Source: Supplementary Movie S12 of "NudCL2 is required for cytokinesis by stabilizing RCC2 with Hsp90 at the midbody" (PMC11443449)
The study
The authors ask whether the proteins NudCL2, Hsp90 and RCC2 have a role in cytokinesis, the physical separation of daughter cells, in cultured human cells.

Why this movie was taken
It belongs to a pair (S12 and S13) testing rapid removal of RCC2 late in division. RCC2-knockout HEK-293 cells express OsTIR1 and RCC2 fused to a mini-AID degron (RCC2-mAID), so that adding auxin causes the fusion protein to be degraded. Cells were synchronised with a thymidine-nocodazole block and released for 30 min, aiming for anaphase, then treated with or without auxin. From the file order this is probably the mock (no auxin) control, but no label confirms it. Grey is differential interference contrast (DIC); blue is Hoechst 33342, which stains DNA. Single panel, 40x objective, one frame every 5 min. The printed clock (hours:min) runs from 00:15 to 03:05, counted from the addition of auxin and Hoechst in the treated cells. No scale bar is visible.

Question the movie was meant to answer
How does division proceed in these cells, and what is its outcome, for comparison between cells with and without auxin?

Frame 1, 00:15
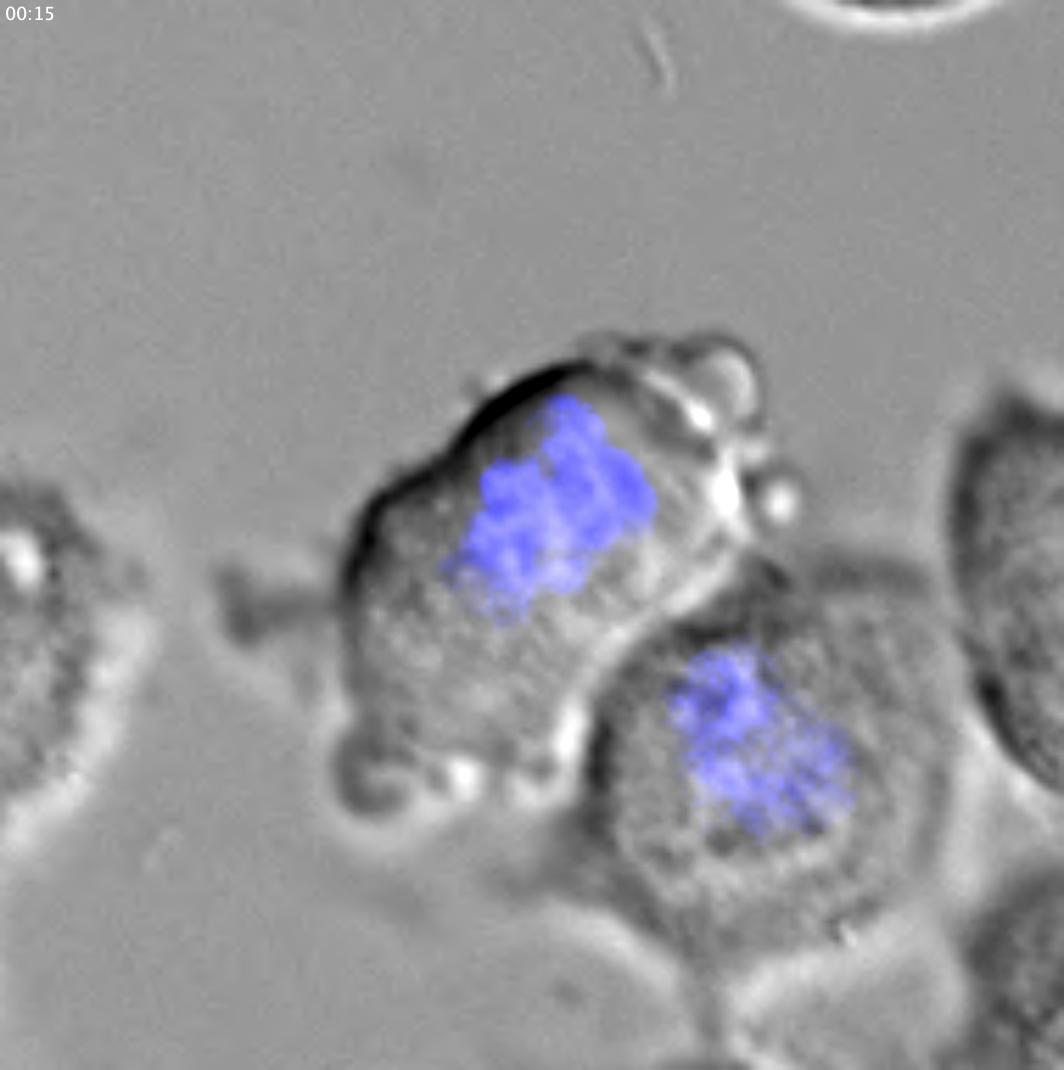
These are human HEK-293 cells whose only intended source of RCC2 is the degron-tagged fusion, which OsTIR1 would mark for proteasomal destruction if auxin were present. In a normal division, the spindle separates sister chromatids at anaphase and signals through RhoA to assemble an actomyosin ring at the equator. The ring furrows the cell down to a thin intercellular bridge, which ESCRT-III later cuts. RCC2 is known from other work to act at centromeres and the spindle midzone and to influence Rho-family GTPases, so removing it late asks whether it is needed for cytokinesis itself. This is probably the no-auxin control, in which RCC2 should persist.

The central cell is in mitosis: its Hoechst-stained chromatin is condensed into one bright, lumpy mass, with no two separated sets yet. The cell is already elongated and blebs at both ends, which suggests a contractile cortex relieving pressure at the poles, as often happens around anaphase onset. It could therefore be in late metaphase or just entering anaphase; its slightly indented flanks are not yet a convincing furrow. The neighbour pressed against it has fainter, grainier DNA in a broader cell body, so its stage is uncertain, and it may be in interphase.

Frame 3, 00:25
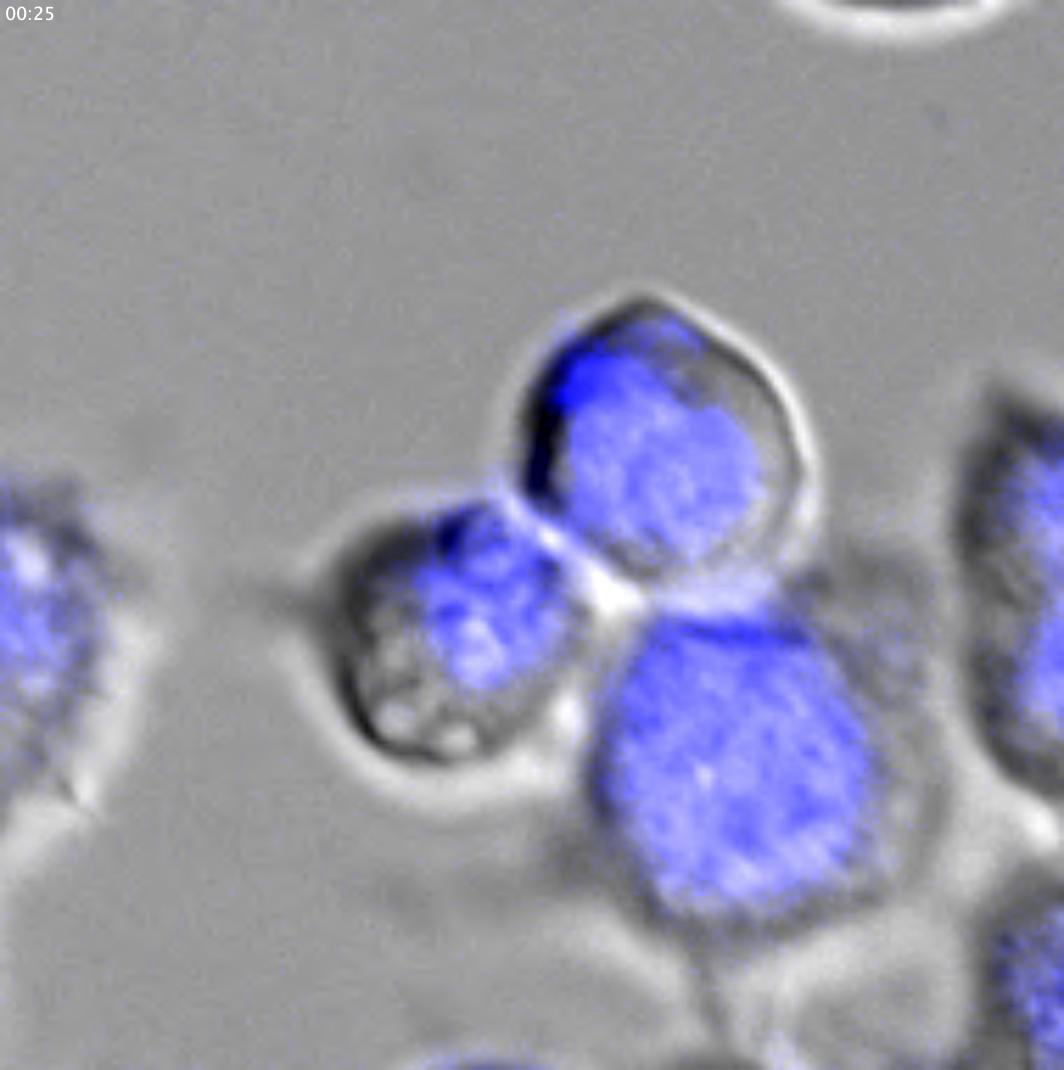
The cell has passed through anaphase and driven its furrow almost to completion. By 00:20 it was already two rounded lobes, each with its own Hoechst-stained DNA mass, and by 00:25 they are two daughters pressed together at a narrow junction. Such quick division suggests that the cell was already at or in anaphase at 00:15. An actomyosin ring probably drove this constriction, though neither the ring nor the expected intercellular bridge is resolved, so abscission cannot be judged.

The blebs persisted at 00:20 and are largely gone by 00:25, consistent with cortical tension easing as the daughters leave mitosis. The upper daughter's DNA looks broader; decondensation, viewing angle or unequal segregation could explain this.

The neighbour stays undivided with a broad, grainy DNA signal, which favours interphase. Hoechst also brightens in surrounding cells, so continuing dye uptake or display scaling, rather than DNA synthesis, probably explains its stronger signal.

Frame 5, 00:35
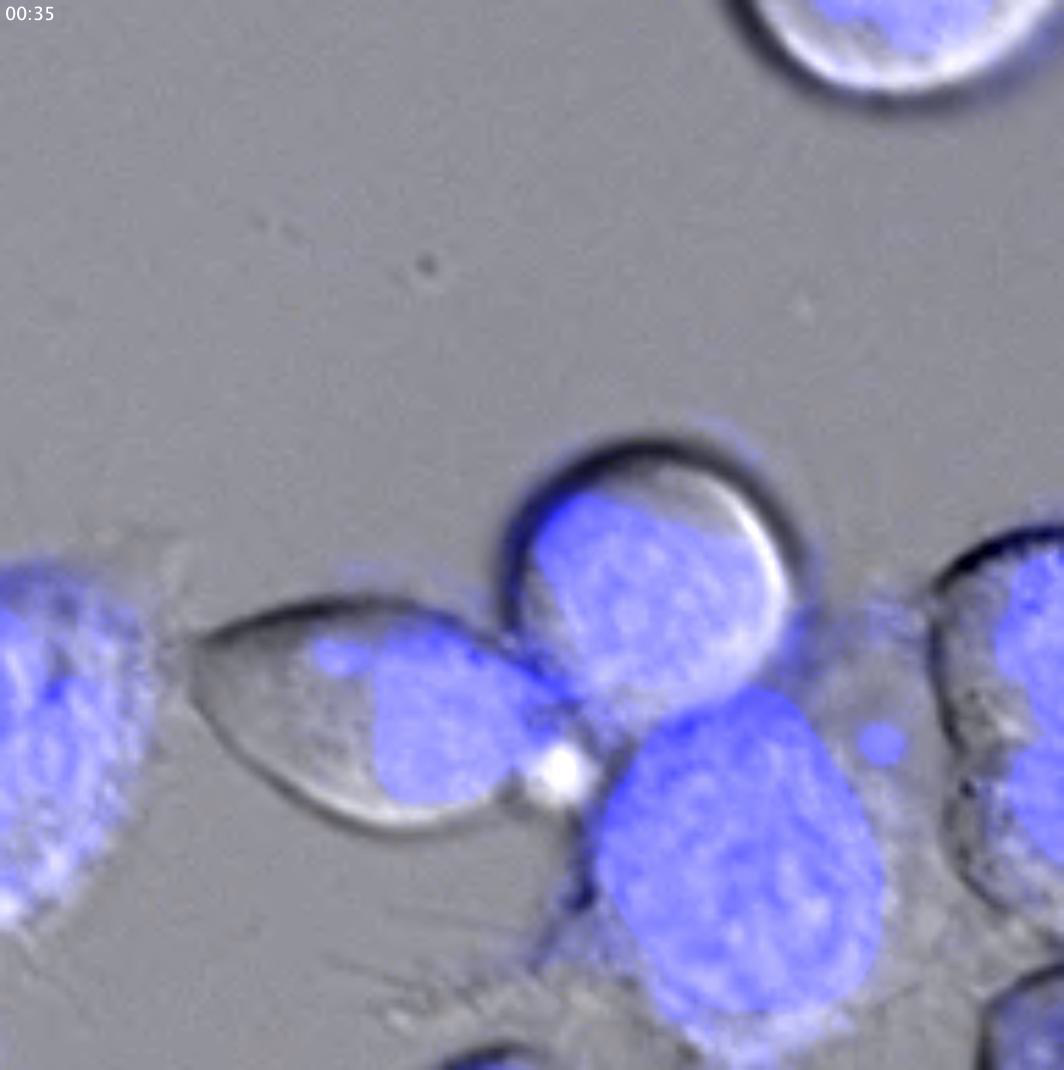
The daughters are leaving mitosis, and one is re-spreading ahead of its sister. The left daughter had already become angular by 00:30 and is now a tapered spindle drawn out away from the junction, whereas the upper daughter remains round. Regrown adhesions and relaxing cortical tension probably drive this.

Hoechst now fills broad, smoother areas in both daughters, consistent with chromatin decondensing inside re-forming nuclei. Decondensation in both does not explain why the upper nucleus is still the larger, so unequal segregation, or different flattening of the two nuclei, remains possible. A small Hoechst-positive body sits beside the left daughter's nucleus. It may be a micronucleus from a lagging chromosome, a known risk after nocodazole release, or a nuclear lobe. The focal plane shifted, so it may not be newly formed.

The neighbour's smooth oval nucleus in flat cytoplasm supports interphase; it too has a small DNA body beside it. The daughters still touch, with no bridge resolved. The refractile blob nearby is too large to call a midbody, so abscission remains undecided.

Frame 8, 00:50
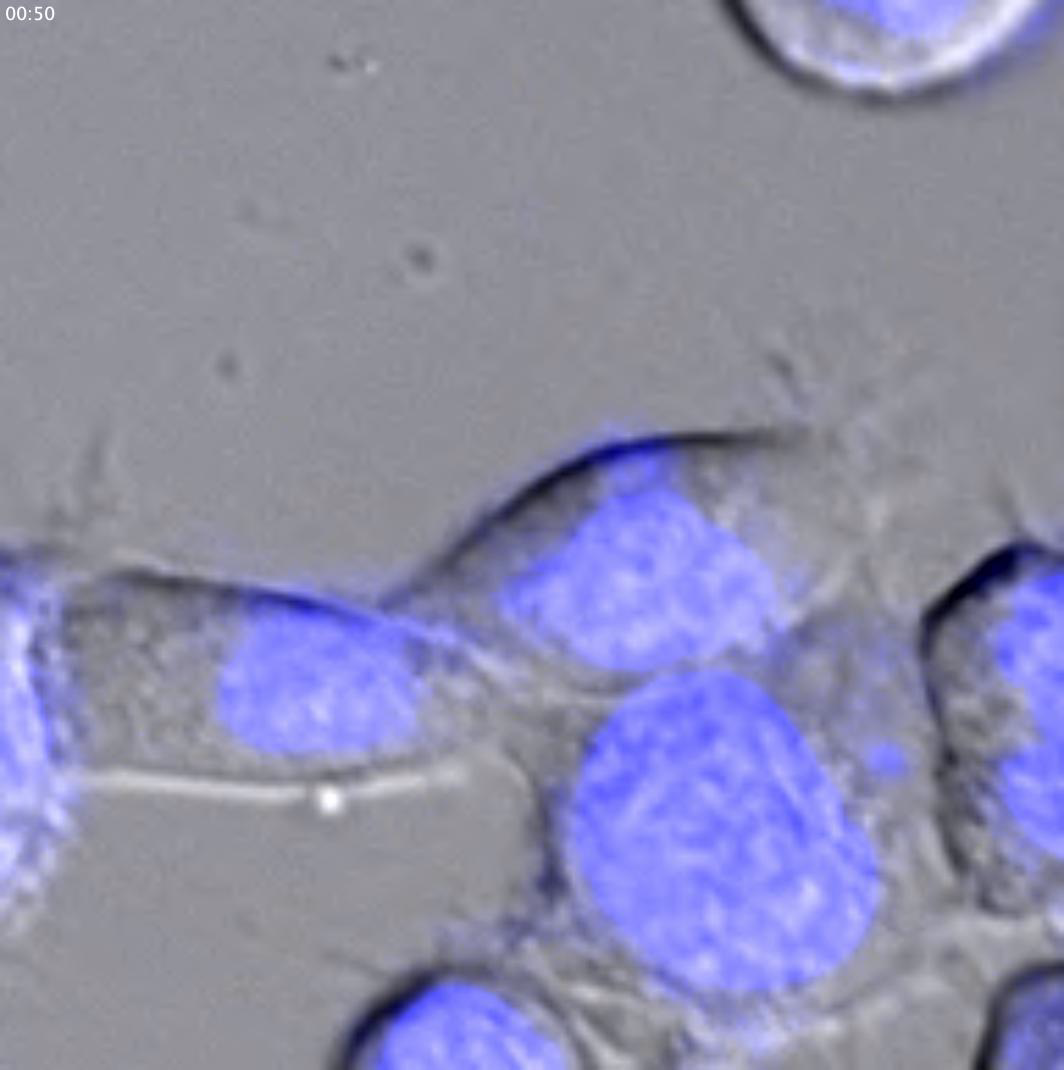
The second daughter has now joined its sister in re-spreading, so both are rebuilding interphase shape and adhesion. The left daughter lengthened first and by 00:45 had reached the cell beyond it. The upper daughter stayed round until 00:40, then put out fine processes on its far side by 00:45 and lies low and tapered by 00:50. Renewed adhesion and actin-driven protrusion probably power this. The nuclei have moved apart, so the daughters are pulling in opposite directions.

Thin strands cross the junction between them. They could include the intercellular bridge, but overlapping cell edges would look similar, so abscission is still undecided. The refractile blob there faded by 00:45, more like a resorbed bleb than a midbody; the bead now on the left daughter's free edge cannot be identified.

The left daughter's small DNA body is no longer distinct, which weakens the micronucleus reading, though it may be out of focus. The upper nucleus has kept a lobe since 00:40, suggesting irregular nuclear reassembly. The neighbour's DNA body persists.

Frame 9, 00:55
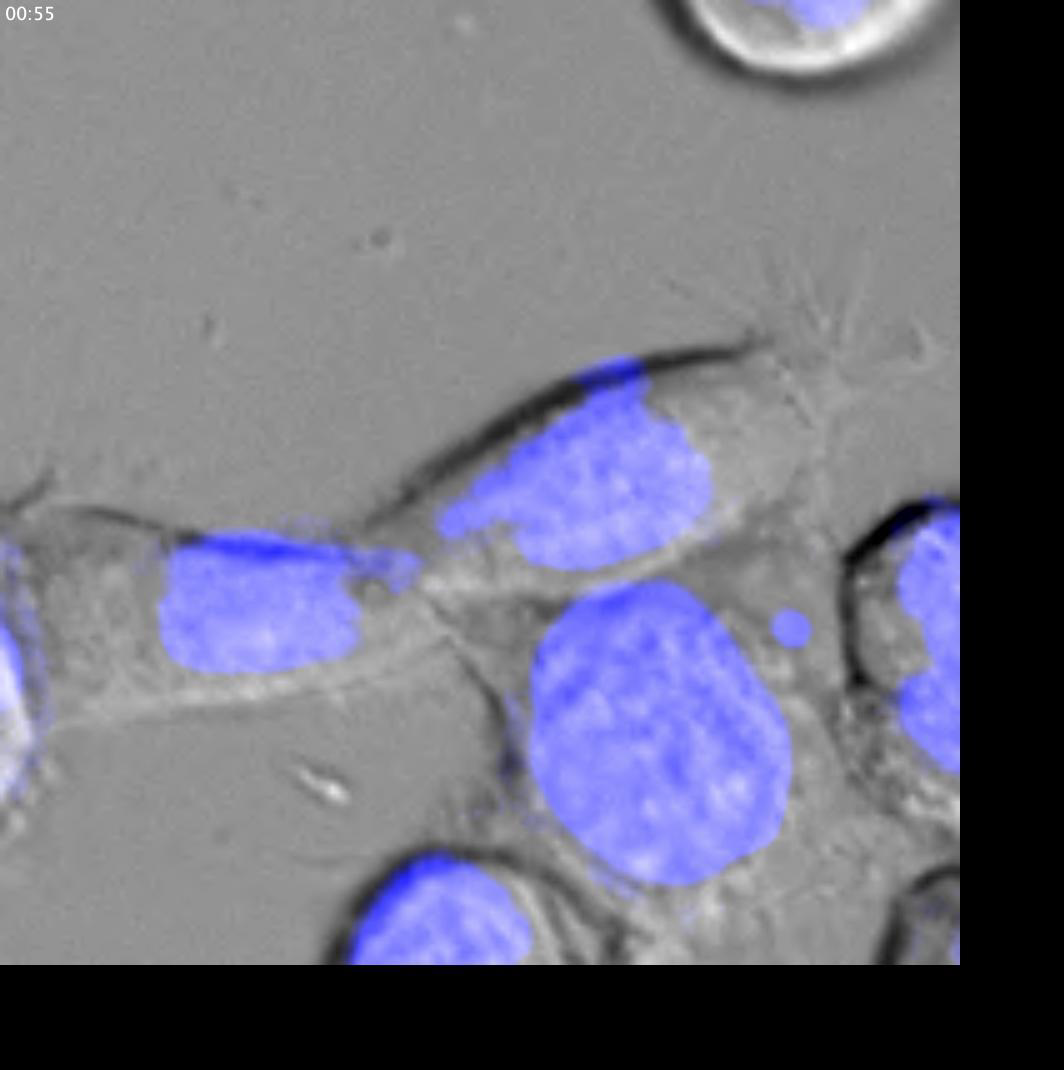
The daughters are still pulling apart, and their nuclei point toward the old division site. Allowing for this frame's smaller magnification, the nuclei are slightly farther apart, and fine processes fan out from the upper daughter's far end. These are probably filopodia or retraction fibres at a site of adhesion and traction.

The upper nucleus now has a tapered extension toward the junction besides its earlier lobe, and a fainter Hoechst-positive projection from the left nucleus faces it. This could be chromatin stretched by incompletely separated chromosomes, or nuclei deformed as the cells elongate. No continuous DNA strand crosses the junction, so a chromatin bridge is not shown, and altered focus and contrast may have exposed projections already present. The cells still meet there, leaving abscission undecided.

The neighbour's small DNA body is now sharply round and separate from its nucleus, favouring a micronucleus. A similar bead now lies clear of the left daughter's edge, so it was probably debris or a shed fragment.

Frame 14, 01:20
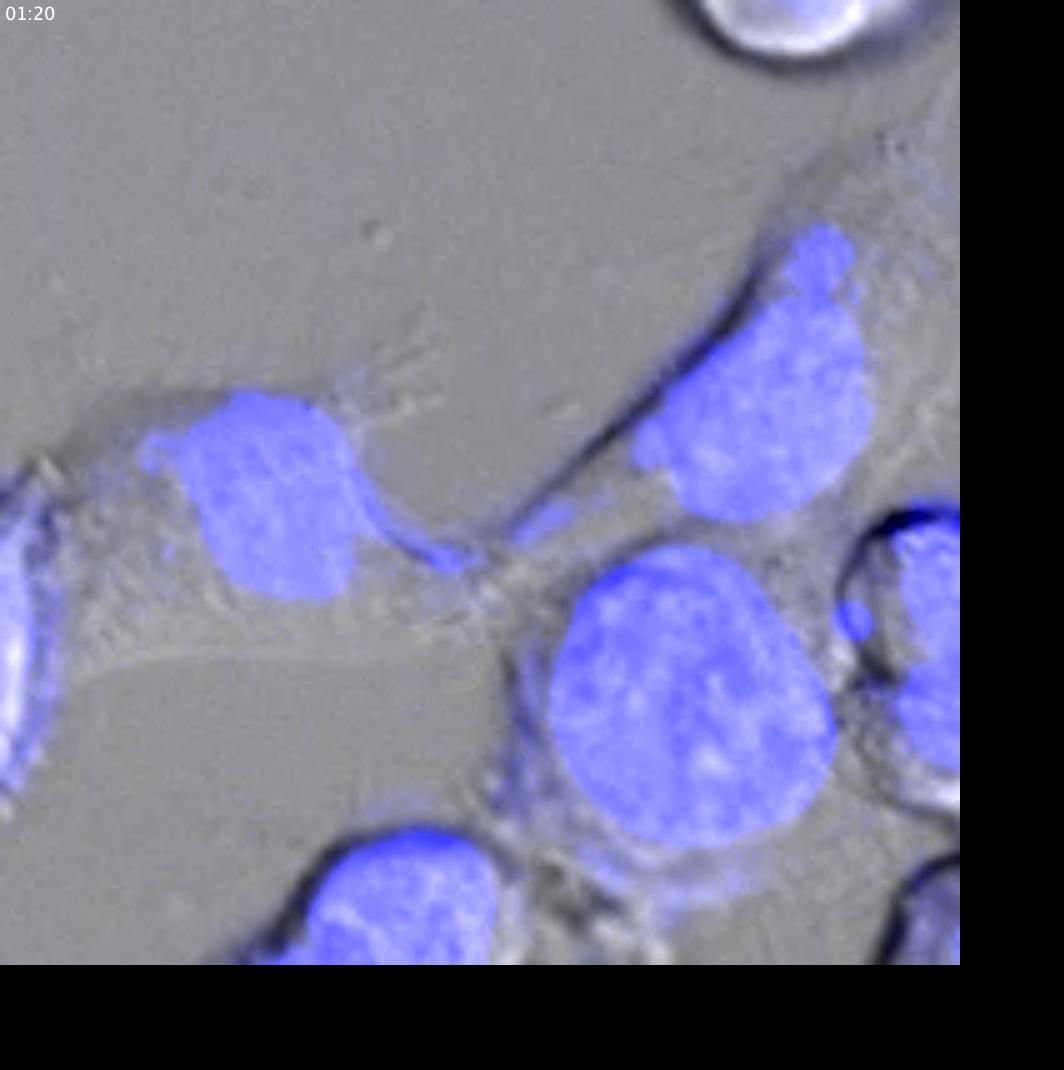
The daughters are migrating apart but probably remain tethered by chromatin caught at the division site. Their nuclei are now about 40% farther apart, and each cell has advanced outward, drawing the contact between them into a thin, curved neck. Traction at the spreading ends is the likely driver.

A Hoechst-positive tail runs from the left nucleus to the neck, and a short DNA segment lies just beyond it, pointing toward the upper nucleus. This segment was already separating from the upper nucleus at 01:00. The aligned DNA makes a stretched or broken chromatin bridge more likely than simple nuclear deformation, though gaps remain. Its near disappearance at 01:10–01:15 coincided with dimmer nuclei, so focus or staining contrast probably explains it. In other human cells, trapped chromatin can delay abscission through Aurora B (PMC8699595); whether that operates here, or the neck is a true intercellular bridge, is unresolved.

The upper nucleus keeps its lobe. A small DNA knob is now distinct on the outer side of the left nucleus, where a small body sat at 00:35, so that body was probably a lobe or an adjoining micronucleus that had been out of focus. If this is the control, faulty segregation occurred despite RCC2, perhaps after nocodazole.

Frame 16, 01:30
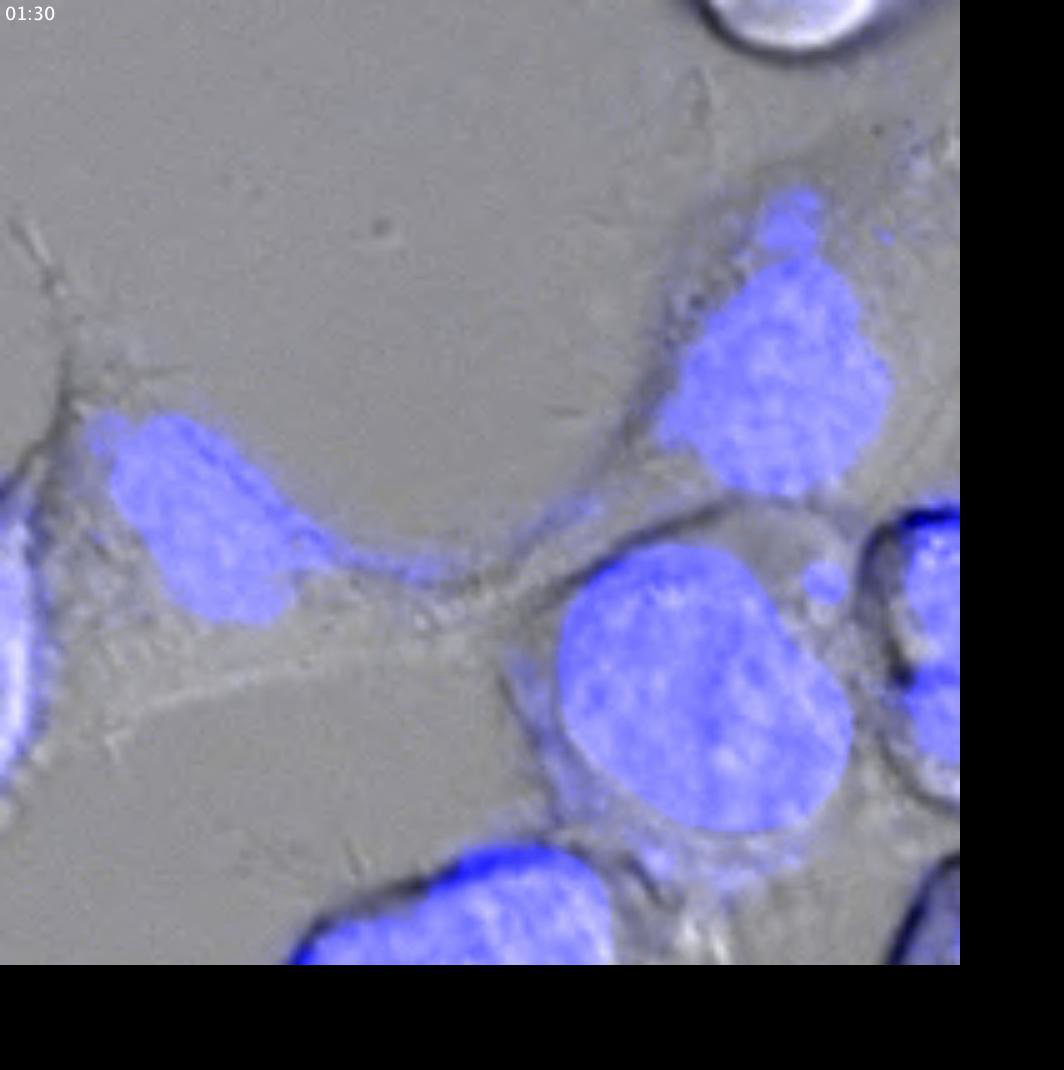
The daughters keep crawling apart, and the DNA between them is giving way rather than holding fast. The distance between nuclei grows by nearly another 20%, mostly because the left nucleus moves outward. The far end of its Hoechst-positive tail follows, but only a little more than half as far, so the tail lengthens and the nucleus is drawn into a teardrop behind it. Something at the neck therefore still drags on the chromatin: trapped DNA resisting traction at the cell front would do this, and so could squeezing of the nucleus into the narrow neck.

The DNA segment on the upper daughter's side keeps its distance from the upper nucleus and moves slightly toward that side. The gap between segment and tail has therefore widened about fourfold since 01:20, and both pieces are fainter. If they once formed one bridge, it has probably thinned beyond detection or broken, although part could lie out of focus. The neck is still continuous cytoplasm or overlapping membranes; no abscission is seen.

The upper nucleus keeps its lobe, and a tiny Hoechst-positive dot beside it since 01:25 could be a DNA fragment or debris. The neighbour's small DNA body now lies clearly inside its cytoplasm, which supports a micronucleus.

